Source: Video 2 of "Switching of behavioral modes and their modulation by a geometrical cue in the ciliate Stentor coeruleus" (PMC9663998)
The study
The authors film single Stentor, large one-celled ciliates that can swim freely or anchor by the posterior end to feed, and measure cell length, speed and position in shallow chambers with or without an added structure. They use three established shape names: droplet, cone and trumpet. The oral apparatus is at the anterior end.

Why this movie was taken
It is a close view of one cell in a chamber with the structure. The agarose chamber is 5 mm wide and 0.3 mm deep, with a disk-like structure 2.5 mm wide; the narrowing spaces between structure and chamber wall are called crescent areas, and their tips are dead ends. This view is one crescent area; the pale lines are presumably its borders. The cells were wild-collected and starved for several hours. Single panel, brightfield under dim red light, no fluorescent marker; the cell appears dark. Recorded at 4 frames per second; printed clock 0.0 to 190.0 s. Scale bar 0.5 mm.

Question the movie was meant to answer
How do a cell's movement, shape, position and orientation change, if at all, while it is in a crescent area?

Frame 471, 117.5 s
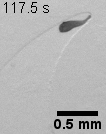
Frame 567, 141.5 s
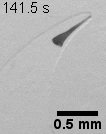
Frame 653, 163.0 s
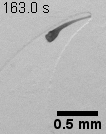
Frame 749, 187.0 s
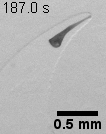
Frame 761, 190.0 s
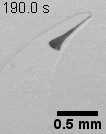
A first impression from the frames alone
Oral flare and body bearing switch together, giving two coupled postures. Seen: the cell lies toward the outer wall with a narrow, squared front (about 103-119 s). It then lies toward the disk side with a flared front and pale spot (about 130-157 s), returns to the outer wall with a narrow front and flank notch (163-168 s), and stays there, squared, during the withdrawal (173.5-179 s). By 187-190 s it is flared on the disk side again. Flare and bearing therefore pair up over about two cycles, and the flare at 129.5 s comes before most of the swing. Inference: opening the asymmetric, spiral membranelle band may create side thrust that steers a tethered cell. Alternatively, roll may be coupled to swing through twist in the stalk, so that one camera view sees a different oral face in each posture. The notes describe the flare and the swings separately and do not report this pairing.

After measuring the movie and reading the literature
Anchored Stentor's flare is probably mostly rolling
In one anchored Stentor the front looks wide when the cell leans to one side of its niche and narrow along the other side, and this is more likely the cell rolling and showing the camera a different face than its mouth opening to steer it.

The test that would decide this, a second view of the same anchored cell, cannot be run. What follows is one cell and three switches.

Stentor's oral end is asymmetric: its membranellar band spirals into a gullet at one end (PMC7017328). Such a front should look different from different sides, so a change from wide to narrow need not be a mouth opening.

The pairing of width and lean is real in the second half of the movie. The front is about 163 um wide on the disk side at 130-138 s, about 127 um along the outer wall at 162.5-172 s, and wide again on the disk side after 186.5 s. With the withdrawal left out, wide fronts occur in 0 of 39 frames near the wall and 59 of 59 far from it. It is not a strict coupling. Up to 126 s there is little or no relation (rho 0.13-0.27), the front can be narrow with the mid-body on the disk side, and at 127-130 s it is already wider at a position where it was narrow before. The rim leads the swing in one of three switches only, which does not support steering by the flare.

Which face is seen changes with width. Wide frames show a pale patch and lip on the disk-side flank; narrow frames show a notch on the other flank. A darkness contrast between the two sides, scaled so that width itself cannot create it, follows rim width at rho 0.88 and does so better than position in every epoch. The narrow front is also darker, as a flattened front seen edge-on would be. I therefore favour roll or tilt, about 70%.

Several results hold that down. Position still relates to width after contrast is allowed for (0.51). A mouth opening sideways would also look paler and more lopsided. The free trumpet of Video1 narrows by up to 18% without tether or body-width change, but its narrowest bout has no asymmetry and is not darker. True opening keeps about 20%.

The source paper pictures both postures in Fig. 4K and reports bending, but in the parts read does not describe or plot rim width or roll; Suppl. Fig. 9 gives length and speed only. That sessile ciliates adjust their orientation is already stated (PMC12854670). What is left as new is small: a measured pairing in one cell, and a possible link of roll to swing whose cause is untested. Orthogonal views of several cells in mirror-image crescents would decide.

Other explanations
1. The oral rim truly opens and closes, with or without roll: about 20% as main cause, and likely enough as a part. For: rim/position relation left after contrast (0.51); thinner, paler wide front; free cell not darker when narrow. Against: notch and patch appear on opposite flanks; the change happens together with attitude markers. Needs: a second view (not available).
2. Opening of the membranelle band makes side thrust that steers the cell (first reader): about 3%. For: 1 of 3 switches with rim leading. Against: 2 of 3 at zero lag; little or no relation up to 126 s. Needs: flow tracers (not available).
3. Outer wall presses the flare shut or sets the roll: about 6% as cause of width. For: 0 of 39 wide frames at head <0.35. Against: narrow fronts away from the wall at 97-107, 118-126 and 180-185 s. It could still help to set the roll.
4. Segmentation or compression artefact: <1% (same at four thresholds; visible by eye).

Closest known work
PMC9663998 (opened, parts): nearest; same cell, reports and pictures the bending of the adhering cell and its direction away from the dead end; lacks rim width, roll, and their relation to swing.
PMC12854670 (opened, passages): states that sessile ciliates actively regulate orientation to feed at an angle to the substratum, citing Pepper 2013; same kind of behaviour, but no rim or roll coupling, and this movie has no flow data.
PMC7017328 (opened, passages): membranellar band spirals into a gullet at one end, so the front is asymmetric; double-vortex feeding flow; no posture switching in the passages read.
PMC2874229 (Pepper 2010): attempted, not in the open collection.
Eight searches found no report of rim width paired with bearing. Tartar 1961 could not be read. Left as new: only the measured pairing and its likely roll explanation in one cell.

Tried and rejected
Stalk bearing as position measure: dominated by bends near the anchor and meaningless in the withdrawal; replaced by position across the traced gap. Pale-patch tracking by maximum brightness fails when the patch fades; replaced by asymmetry and a width-scaled contrast. Image registration for drift followed the moving cell and was dropped; walls and anchor stay put by eye. Video1 turn rate did not track rim width (r -0.13). Video1 is compared in pixels within that movie because its bar measurement was unreliable. The withdrawal is excluded from correlations because the head axes fail when the cell is short.

